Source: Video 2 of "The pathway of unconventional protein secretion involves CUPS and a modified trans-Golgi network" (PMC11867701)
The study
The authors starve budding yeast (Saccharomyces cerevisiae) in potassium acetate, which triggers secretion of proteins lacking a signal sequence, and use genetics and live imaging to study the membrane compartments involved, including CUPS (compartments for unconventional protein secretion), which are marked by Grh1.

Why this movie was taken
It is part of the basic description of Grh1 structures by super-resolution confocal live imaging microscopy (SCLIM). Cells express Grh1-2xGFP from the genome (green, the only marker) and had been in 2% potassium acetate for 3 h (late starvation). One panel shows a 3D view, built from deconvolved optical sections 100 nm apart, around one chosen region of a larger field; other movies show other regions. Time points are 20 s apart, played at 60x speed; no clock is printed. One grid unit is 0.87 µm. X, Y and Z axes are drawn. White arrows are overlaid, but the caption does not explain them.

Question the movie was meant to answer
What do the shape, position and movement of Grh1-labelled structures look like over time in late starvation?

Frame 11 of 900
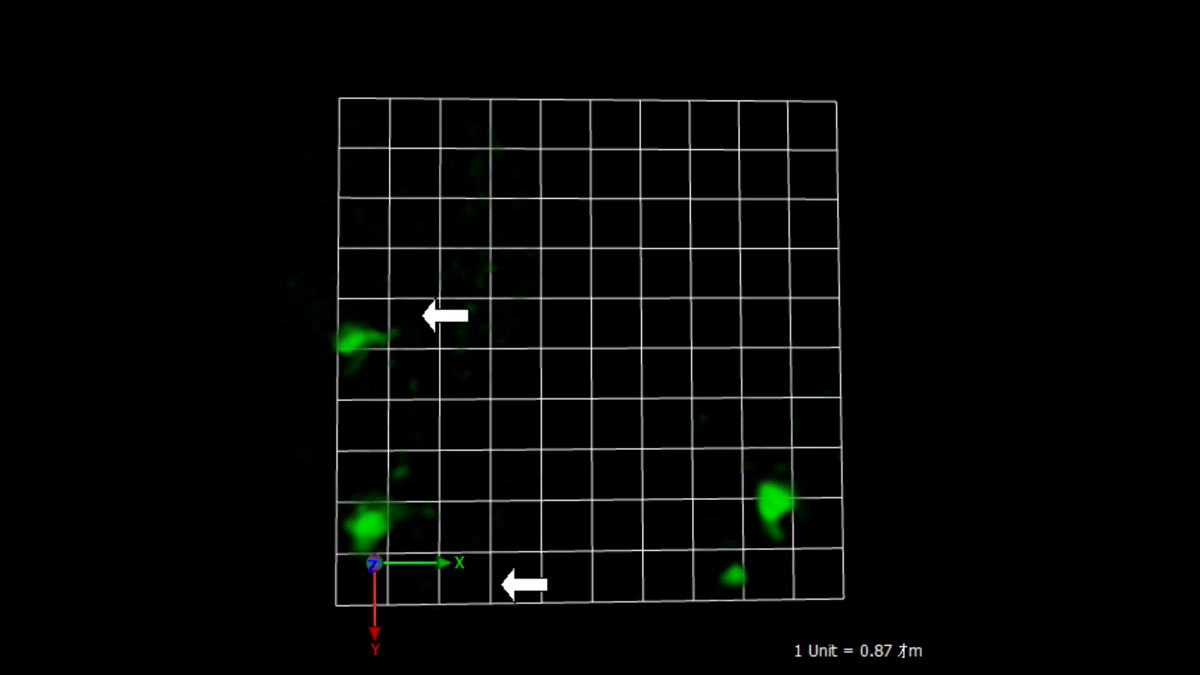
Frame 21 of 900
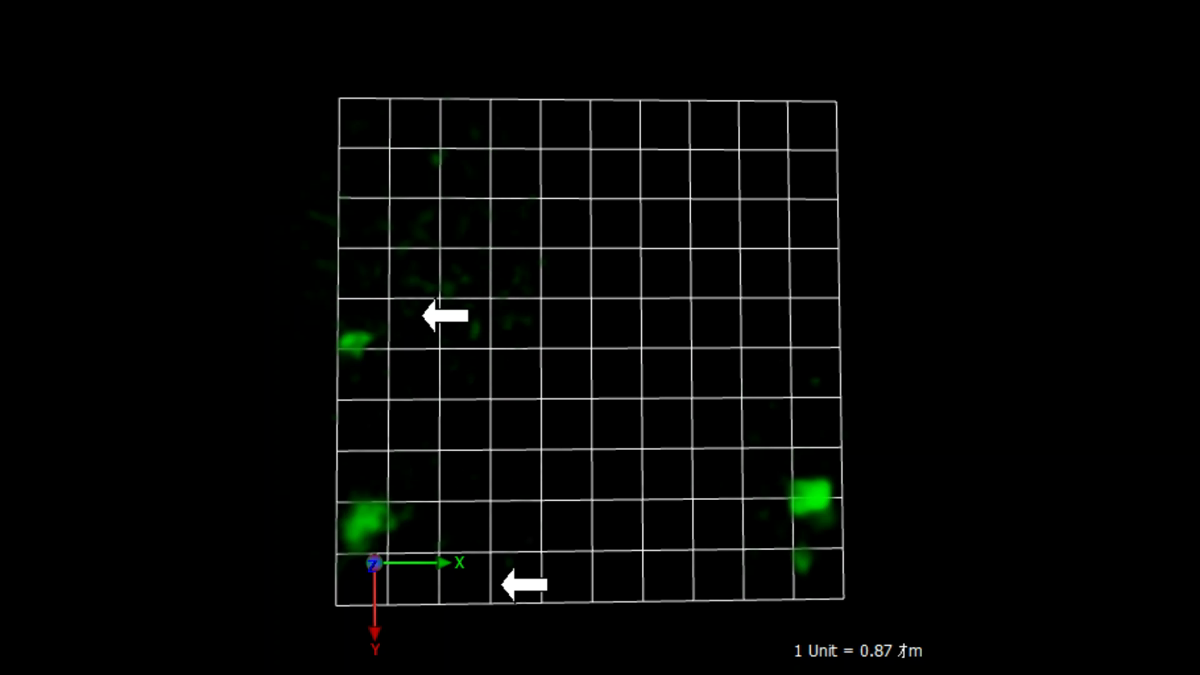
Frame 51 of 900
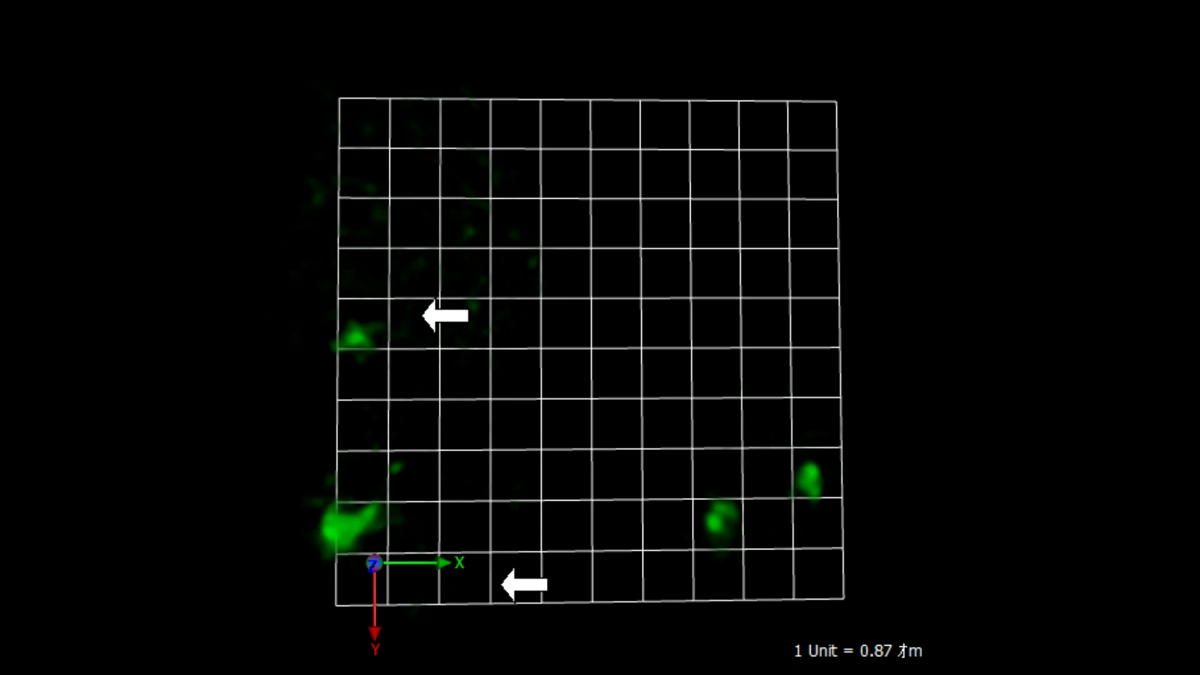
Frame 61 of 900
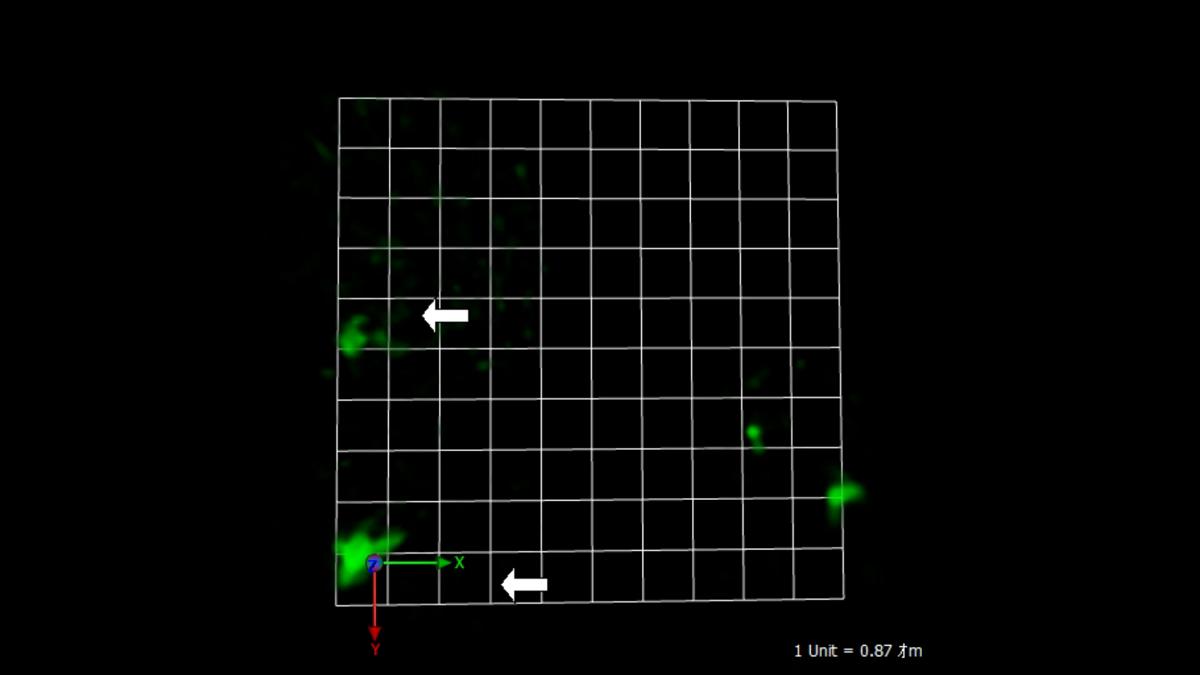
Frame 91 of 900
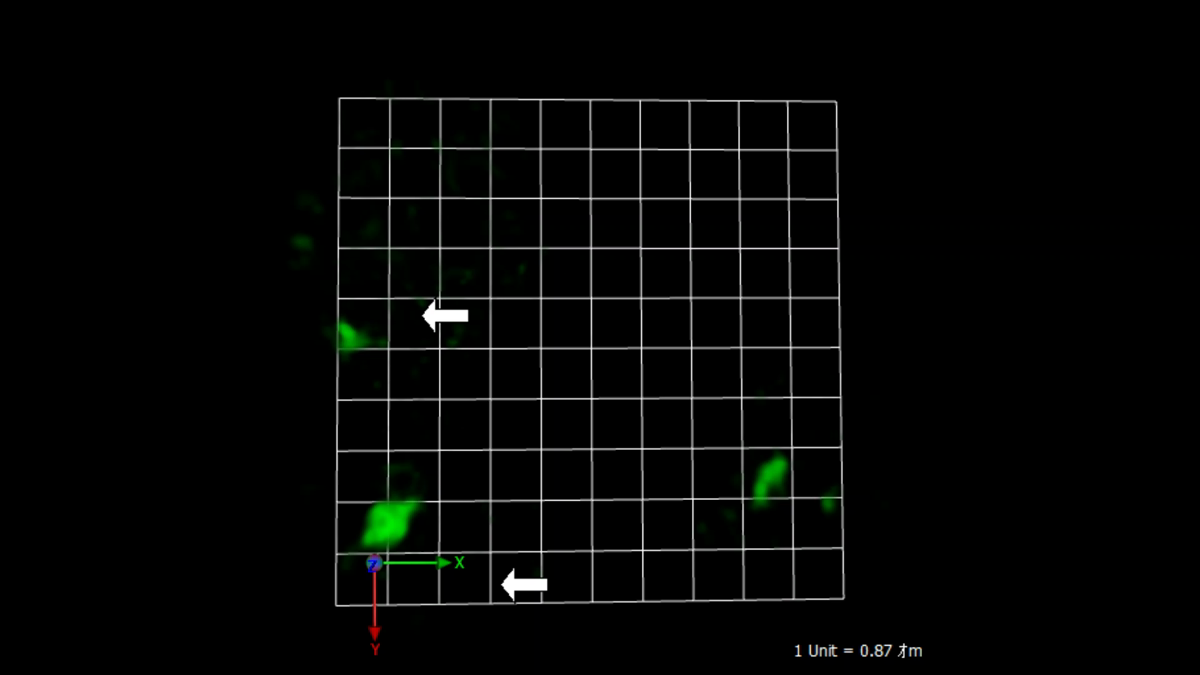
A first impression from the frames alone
A nearly fixed small Grh1 site is repeatedly approached by the large compartment and survives each visit. Seen: a small Grh1 spot returns to almost the same place (frames 11, 51, 209, 349, 383, 434, 536, 561, 723, 740, 803) while the large core wanders by more than 1.5 µm. When the core comes near, its loop, bumps or prong fall close to that same place (frames 91, 102, 179, 219, 575), and the spot is seen again after the core leaves. It looks especially bright at frame 723, after a long stay of the core nearby. Part of what the notes call fringe may therefore be this separate site in contact with the core. Inference: the spot could be a stationary membrane domain, such as a remaining ER exit site, or a docking point where membrane is exchanged. A passive structure crossing the focal depth is the main alternative.

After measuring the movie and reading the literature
A small fixed Grh1 spot beside moving CUPS
In one starving yeast cell a small, flickering Grh1 spot stays at one place at the edge of the area where the large mobile Grh1 compartment wanders, but the compartment comes there no more often than to other places it can reach, and no exchange of material is shown.

Two parts of the claim fail or cannot be tested. The large compartment does not favour the spot: of 1590 places it reached, 936 were approached at least as often. And with a single marker, neither the spot's identity nor exchange of Grh1 can be tested.

What holds is narrower. In one cell, a faint Grh1 spot returns to one place at the upper edge of the large compartment's range. With the compartment more than 0.3 µm away, it was detected in 44 of 74 time points, clearly in 29. Its position scattered by about 0.1 µm while the compartment ranged over 1.5-2 µm, and the two were unrelated. Elsewhere away from large compartments, small specks returned to one place at most 10 times in 90, against 26 in 73 here, and the result holds at five thresholds within the same cell. The proposed refutation therefore fails.

Video 4 renders the same data obliquely. The spot was present in 21 of 21 time points where the first view showed it clearly. Spot and compartment drift in depth at similar rates, which suggests focus drift; that is inference. The spot flickers without memory over 20 s and becomes rare at the end (6 of 16). One surviving structure and several successive ones at the same place cannot be told apart, so "survives each visit" means only that a spot is seen there afterwards.

Contact is possible. The blurred compartment spans the spot's depth in 4 of 7 time points of the first period of visits and 11 of 11 of the second, where spot depth is interpolated. It does not at frame 723, the supposed sign of exchange (0 of 2). That brightness follows dim or absent time points and is equalled at time point 19. Slightly higher signal after visits (p=0.03) can come from nearby fringe and decline over time.

The source paper speaks generally of Grh1 structures contacting each other. Its Fig. 5 D shows a faint unmarked dot at 480 s, and Fig. 8 has no such site. The nearest paper opened, PMC10950332, shows Grh1 puncta approaching ER exit sites for 2-3 s during growth; in PMC4868542 CUPS transiently meet Snf7 structures. The original CUPS papers were not available. Videos 1 and 3 gave 0 of 2 repeats. What remains new is one cell in which a small Grh1 site keeps its place beside a mobile CUPS.

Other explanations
1) Fringe of the core. Against: no dependence of position on core, and seen with the core >1 µm away. For: within visits, loops and prongs cannot be separated from the spot. 5% for the far detections; undecided for the near ones.
2) Random specks. Against: same-cell counts 10-34 versus 2-9 at five thresholds. 3%.
3) Passive structure crossing depth. The movie renders a whole z-stack and the spot fades in both views together (rho 0.88), so single-plane defocus does not explain the fast flicker; depth drift may contribute to the late fading (tp 75-90, 6/16). Late fading 15%. Fast flicker: noise near the deconvolution/display threshold or a real change, cannot tell.
4) Docking or exchange site. For: depth ranges overlap in 15 of 18 contact tp. Against: no preference, no lasting signal change, no overlap at frame 723. 8%.
5) ER exit site. Literature fits, no second marker. Cannot tell, about 35% as identity.
6) Rendering artefact or hot pixel. Against: fixed in XY but drifting in Video 4. 3%.
7) Several short-lived structures formed successively at one place, rather than one survivor: not excluded, because the spot is lost in 30 of 74 tp and brightness has no memory. About 25%.

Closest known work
Nearest: PMC10950332 (passages opened). Growing yeast, SCLIM: Grh1 puncta approach Sec13 ER exit sites, stay 2-3 s, leave. Same: a Grh1 membrane near another site, then apart. Differs: two markers, growth, seconds.
PMC4868542 (passages opened): in starvation CUPS transiently meet Snf7 structures, 37 events in 25 of 96 cells, 10-30 s or up to 10 min; Grh1 goes to one or two larger compartments. Same: transient contacts at CUPS. Differs: Snf7 partner, no fixed small Grh1 site in the passages read.
PMC11867701 (source, passages opened): Grh1-Grh1 and CUPS-modified TGN contacts, no fixed site.
PMC10184828 (abstract only): Sec16/Sed4 at ER exit sites.
Bruns 2011 and Cruz-Garcia 2014 were not found by search and not read, so a fixed small Grh1 punctum in starvation could already be shown there.
Left as new: only that, in one late-starvation cell, a small Grh1 site keeps its place for most of 30 min beside a mobile CUPS.

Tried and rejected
Automatic spot tracking in Video 4 was contaminated by core caps after tp 57 and gave no trend; replaced by 11 checked readings up to tp 57 plus two less certain ones, and then by a signal test up to tp 57 with off-line controls. The first depth estimate in a check, from the contaminated trend, is discarded. A hotspot script returned all zeros from a masking bug and was rerun. Brightness rising near the core (rho -0.31 with distance) and after visits (p=0.03) was not accepted as exchange. My earlier statement of two directed-looking visits was dropped: at this place there are 6 separate runs, grouped in two periods.

